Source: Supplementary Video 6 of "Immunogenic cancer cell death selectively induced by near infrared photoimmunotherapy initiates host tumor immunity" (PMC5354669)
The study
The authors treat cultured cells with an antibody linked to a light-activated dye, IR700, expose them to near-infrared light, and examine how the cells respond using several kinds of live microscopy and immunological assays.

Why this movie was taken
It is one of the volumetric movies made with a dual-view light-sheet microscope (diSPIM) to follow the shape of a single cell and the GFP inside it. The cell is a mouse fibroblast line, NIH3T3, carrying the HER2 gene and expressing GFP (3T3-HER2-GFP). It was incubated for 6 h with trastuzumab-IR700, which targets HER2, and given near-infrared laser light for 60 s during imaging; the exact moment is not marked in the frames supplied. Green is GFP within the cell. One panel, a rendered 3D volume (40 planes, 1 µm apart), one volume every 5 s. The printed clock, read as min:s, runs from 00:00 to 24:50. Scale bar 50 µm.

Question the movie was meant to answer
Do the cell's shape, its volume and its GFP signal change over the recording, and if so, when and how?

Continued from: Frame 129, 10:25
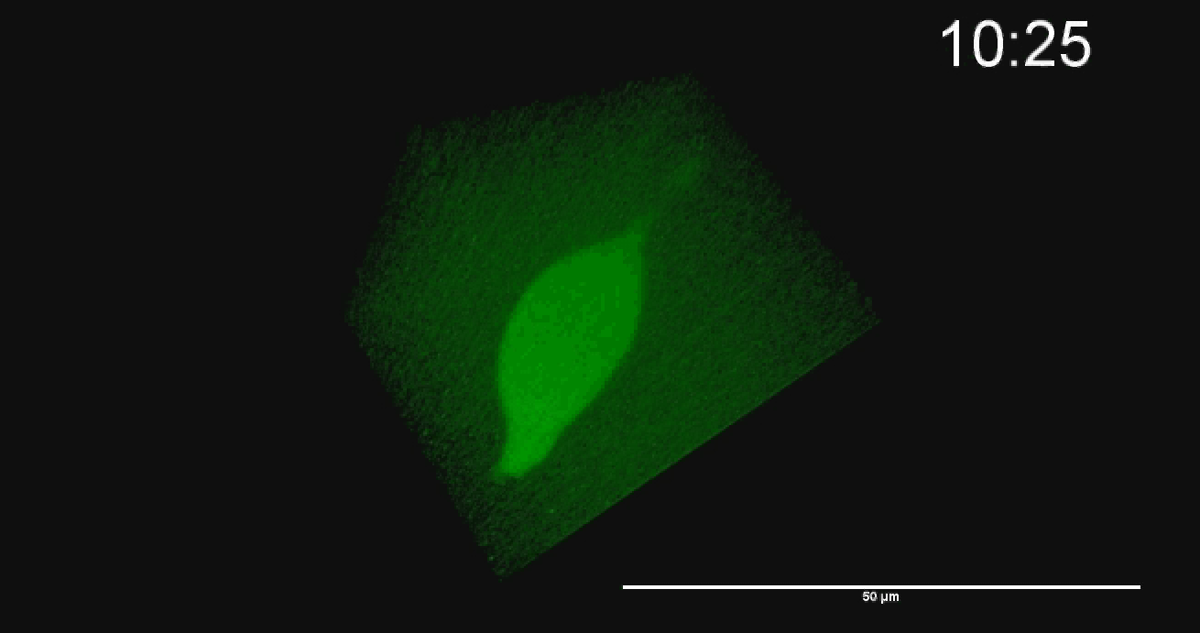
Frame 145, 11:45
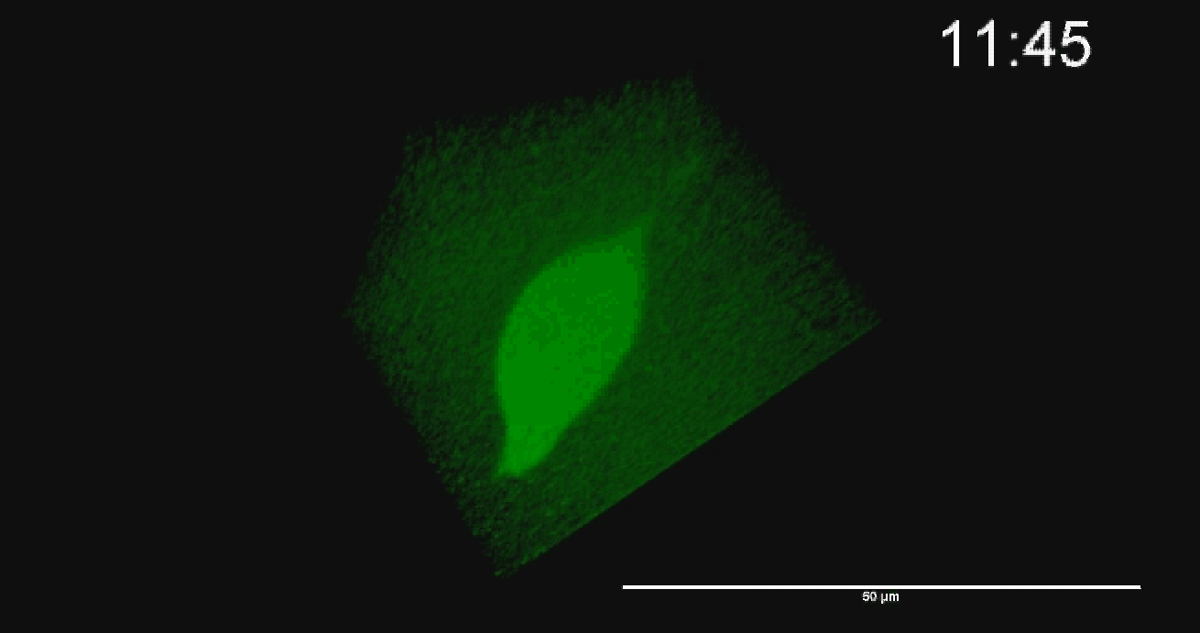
The fibroblast keeps swelling at a reduced rate more than ten minutes after the presumed end of the light dose, with its GFP still inside. From 10:25 to 11:45 its body widens from about 9.5 to 9.7 µm, chiefly on the flank beside the blunt end, so the expansion has slowed but not stopped. Its outline encloses somewhat over a third more area than at baseline. The opposite flank barely moves, and the blunt end stays in place.

This suits an ion leak that still slightly exceeds the pumps, held back by cortical and membrane tension. A cytoskeletal adjustment now nearing completion is less likely after so long a one-way enlargement, but it cannot be excluded from one view.

The edge remains smooth and unblebbed, so the cortex is probably attached throughout. GFP in the body is about a fifth below its starting level and no halo surrounds the cell, which again favours dilution over a protein-sized breach. The tip of the thin process persists as a faint patch in the same place, with almost nothing visible between it and the body.

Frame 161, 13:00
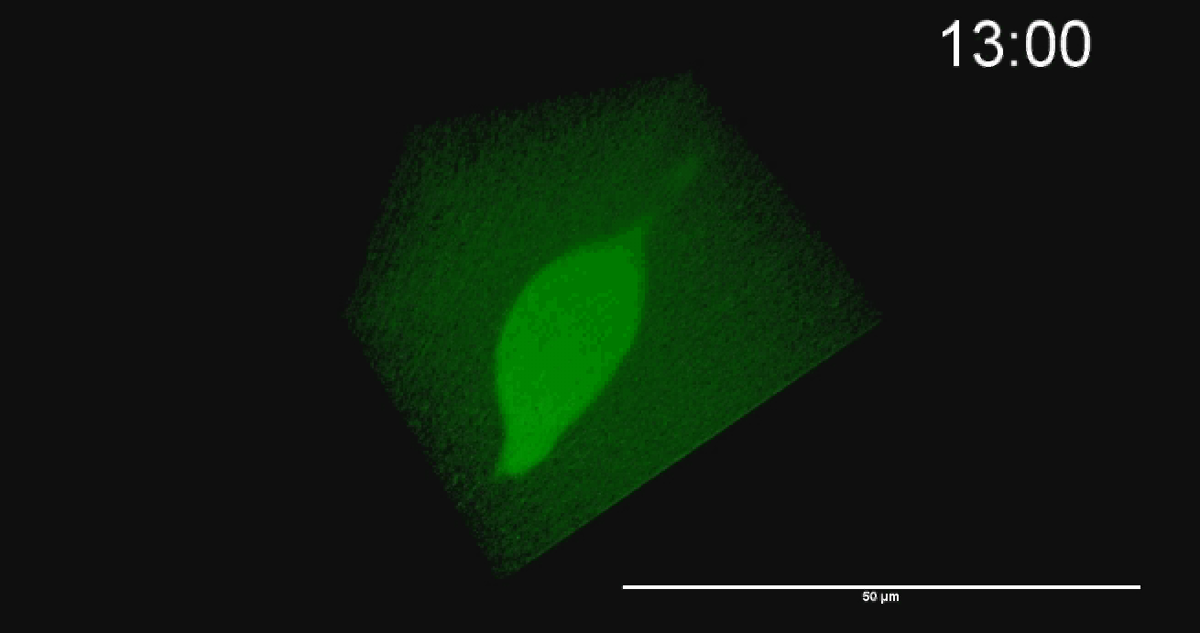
The fibroblast's body enlarges only slightly from 11:45 to 13:00, almost twelve minutes after the presumed end of the light dose. It goes from about 9.7 to 9.8 µm across, a step close to the limit of measurement, and remains much fuller than the spindle at the start. Both ends hold their positions, which suggests that its adhesions still anchor it.

The decline in rate since the fast phase argues against a runaway leak. Pumps, membrane repair or rising cortical and membrane tension could each be limiting water entry, and GFP cannot tell them apart. A cell that has simply lost less ion balance as its lesions seal would follow the same course.

The edge is smooth and unblebbed, and GFP in the body stays about a fifth below its starting level with no halo, which argues against cortical detachment or a protein-sized breach. The thin process survives as a faint tip in its original place, with the stretch joining it to the body close to background, so this end has not retracted.

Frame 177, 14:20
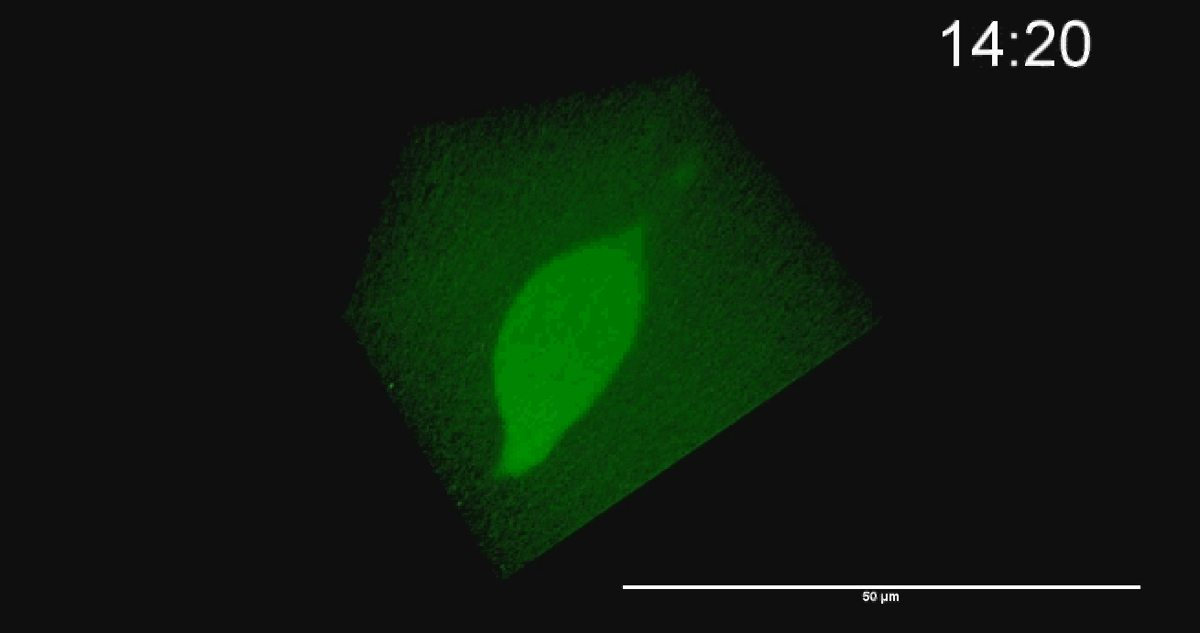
The fibroblast's body is still enlarging slowly more than thirteen minutes after the presumed end of the light dose. From 13:00 to 14:20 it widens from about 9.8 to 10.0 µm, with the region beside the blunt end filling most, and its outline is now roughly 40% larger than at baseline. Its length is nearly unchanged, so ordinary rounding of a fixed volume is an unlikely cause unless the body is also flattening. Slow water entry behind a small ion leak remains the simplest explanation.

GFP in the body has fallen to about three quarters of its starting level, still without a halo. That is near what dilution of a fixed amount of protein would give, so the membrane probably still retains it. The edge stays smooth and unblebbed.

The tip of the thin process is a small, faint patch still in place, so it has not retracted and its adhesion probably holds. The stretch joining it to the body stays almost at background, as it was several minutes ago, which fits a tether too fine to detect; gradual bleaching cannot be excluded.

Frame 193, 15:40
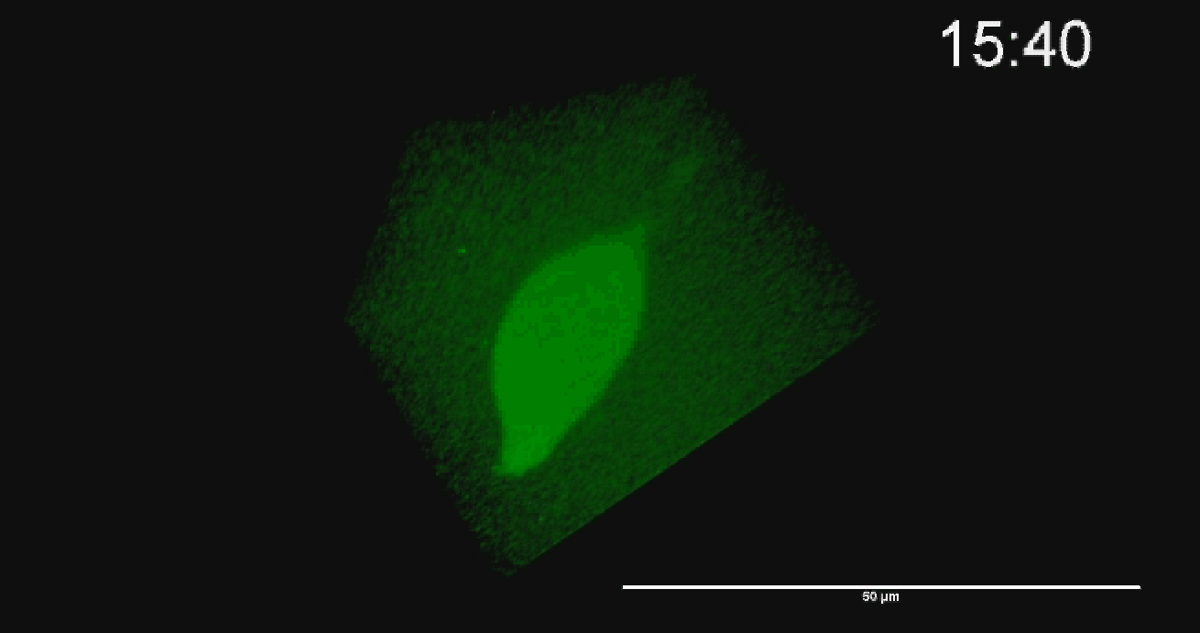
The fibroblast's body widens a little further from 14:20 to 15:40, about fourteen and a half minutes after the presumed end of the light dose. It goes from about 10.0 to between 10.1 and 10.2 µm across, mainly through further filling beside the blunt end, while the opposite flank stays put. Swelling is therefore very slow but has not stopped; the compressed images pass on such small movements in steps, so a short interval can look still. A slight excess of ion entry over pumping would drive this, with cortical and membrane tension absorbing most of the pressure.

The edge remains smooth and unblebbed. GFP in the body holds at about three quarters of its starting level with no halo, which again argues against cortical detachment or a protein-sized breach.

The tip of the thin process persists as a faint patch in the same place, so its adhesion probably still holds. The stretch joining it to the body remains nearly undetectable but shows no recoil, which fits a fine surviving tether better than severing.

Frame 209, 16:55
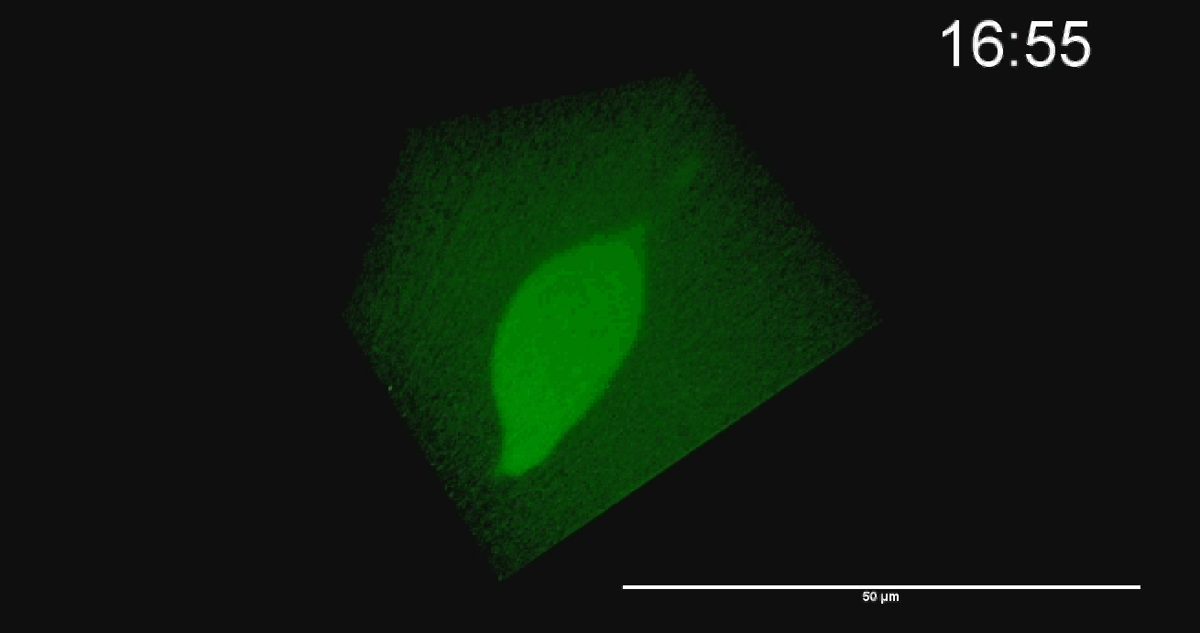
The fibroblast goes on widening very slowly from 15:40 to 16:55, almost sixteen minutes after the presumed end of the light dose. Its body gains about a tenth of a micrometre, to about 10.3 µm across, and its outline about 2% in area. Such a step alone would be negligible, but it continues the direction of every interval since the light, so water entry is probably still slightly ahead of the pumps.

The edge is smooth and unblebbed, and GFP in the body stays at about three quarters of its starting level, so neither cortical detachment nor a protein-sized breach is evident. A membrane that passes ions but not a 27 kDa protein would give this pairing of a fuller body with diluted, retained GFP.

The tip of the thin process is still a faint patch in its original place, which modestly supports an adhesion that still holds. The link to the body is too close to background to follow. Pumps, repair and tension may be close to balancing the leak, but delayed failure is not excluded.

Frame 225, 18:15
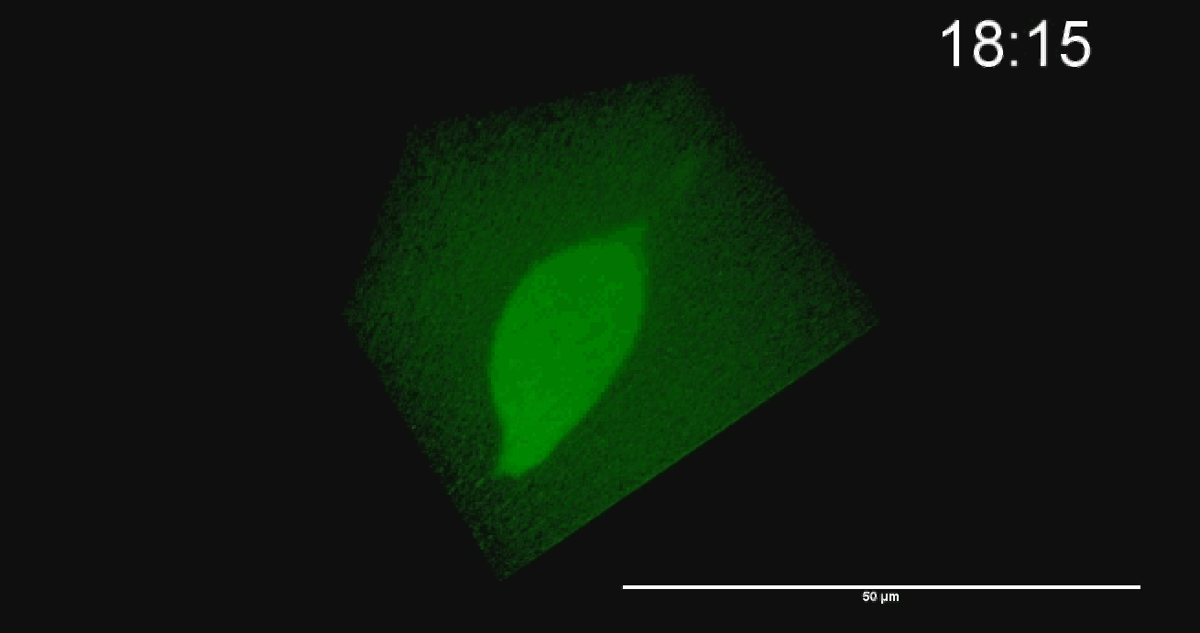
The fibroblast still swells very slowly about seventeen minutes after the presumed end of the light dose, keeping its GFP inside. From 16:55 to 18:15 its body widens from about 10.3 to 10.4 µm and its outline grows by about 2%. The region beside the blunt end fills a little more, so that the waist which had marked it is becoming shallower, and the shoulder sits fuller against the base of the thin process. Water slowly filling the body between tethered ends would do this; cortical tension alone would not be expected to keep enlarging the outline at nearly constant length.

The edge stays smooth and unblebbed, and GFP in the body is a little over a quarter below its starting level without a halo, so the cortex is probably still attached and no protein-sized breach is evident. The tip of the process is fainter but keeps its place, so its adhesion probably holds; bleaching or further thinning could explain its dimming.

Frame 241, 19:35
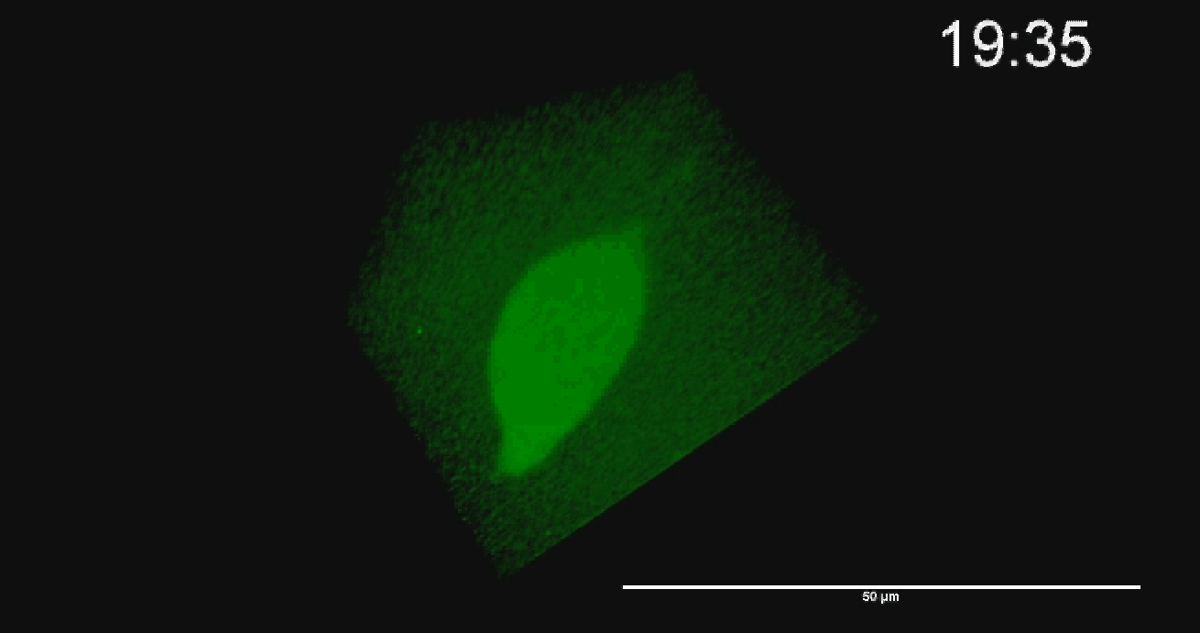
The fibroblast continues its slow swelling more than eighteen minutes after the presumed end of the light dose. From 18:15 to 19:35 its body widens from about 10.4 to between 10.5 and 10.6 µm, and its outline grows by only about 1–2%. This modestly favours continued water entry, with ions leaking in slightly faster than pumps remove them, at a rate far below that of the fast phase. Rising cortical and membrane tension probably contributes to the slowing, although repair of the membrane would look the same.

The edge stays smooth and unblebbed. GFP in the body remains a little over a quarter below its starting level with no halo, so no cortical detachment or protein-sized breach is evident. The blunt end keeps its position, which suggests that its adhesions hold. The tip of the thin process is a very faint patch in the same place.

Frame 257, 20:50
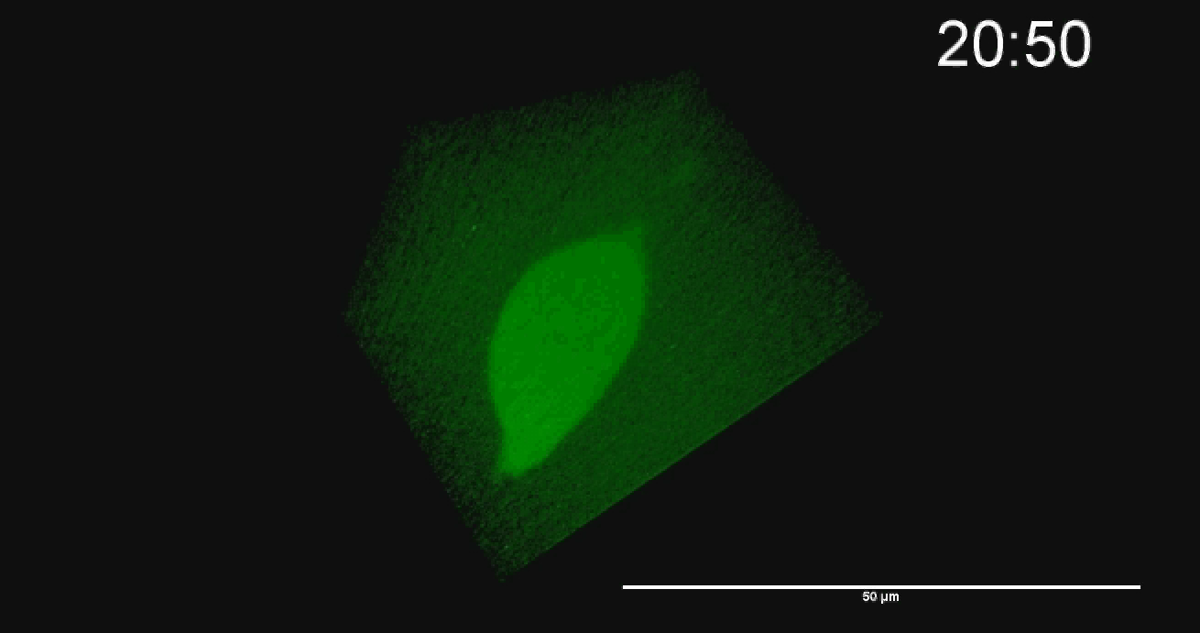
The fibroblast's body gains at most a tenth of a micrometre from 19:35 to 20:50, almost twenty minutes after the presumed end of the light dose, reaching about 10.7 µm across. That is within measurement error for one interval, so water entry is now very slow or nearly balanced.

The edge stays smooth and unblebbed, which again argues against cortical detachment. GFP in the body is now nearly 30% below its starting level, yet no halo surrounds the cell; dilution in a larger volume explains this better than a protein-sized breach, with some bleaching possible. The blunt end keeps its position, so its adhesions probably still hold. The far tip of the thin process is barely above background but has not visibly recoiled.

A cell near this balance is not necessarily undamaged. Ion gradients may have partly run down, leaving less driving force for water, while pumps and cortical tension hold what remains; GFP reports none of these directly.

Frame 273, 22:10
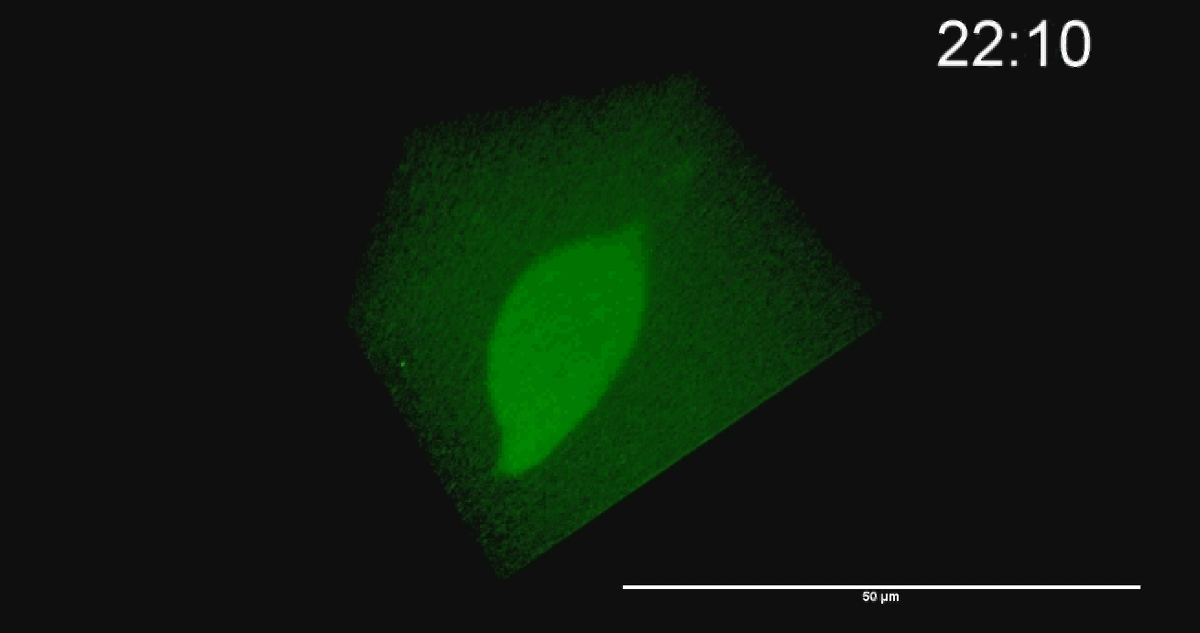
The fibroblast's body is about 10.8 µm across by 22:10, only about a tenth of a micrometre wider than at 20:50, roughly twenty-one minutes after the presumed end of the light dose. The edge stays smooth and unblebbed, so neither faster swelling nor cortical detachment is evident.

GFP in the body is now about a third below its starting level, but its edge stays sharp and no halo spreads around the cell, which argues against a protein-sized breach. The body's outline is more than half again as large as at baseline with little change in length. If thickness had not changed, volume would be up by about that much and a fixed amount of GFP would be diluted by somewhat over a third, close to the dimming seen. If the cell had thickened as much as it widened, dilution should be greater. A rendering that sums signal through depth would weaken this argument, because simple flattening would then dim GFP too.

A very faint patch persists at the far tip of the thin process, so its adhesion may still hold.

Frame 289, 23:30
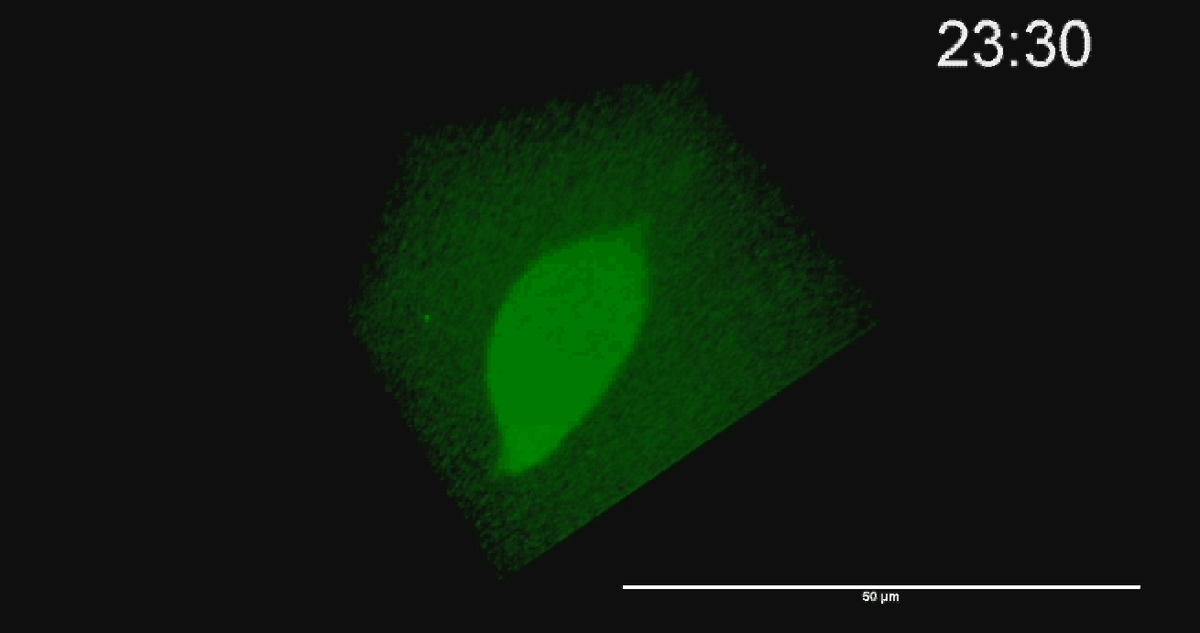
The fibroblast holds its shape, volume and protein content from 22:10 to 23:30, more than twenty-two minutes after the presumed end of the light dose. The body stays about 10.8 µm across and neither flank moves by more than the scatter between volumes, so swelling has no measurable progress here. The blunt end keeps its position, which suggests its adhesions still hold.

The edge stays smooth and unblebbed, and GFP in the body stays about a third below its starting level without falling further, so no protein-sized leak has opened. The far tip of the thin process is now barely separable from background, so its attachment can no longer be judged well.

Pumps, repair and cortical tension may now offset the ion leak, or the ion gradients that draw water may have run down in a cell that can no longer recover. The pause after so long an enlargement marks a balance of forces, not a return to baseline, and this cell has not ruptured so far.

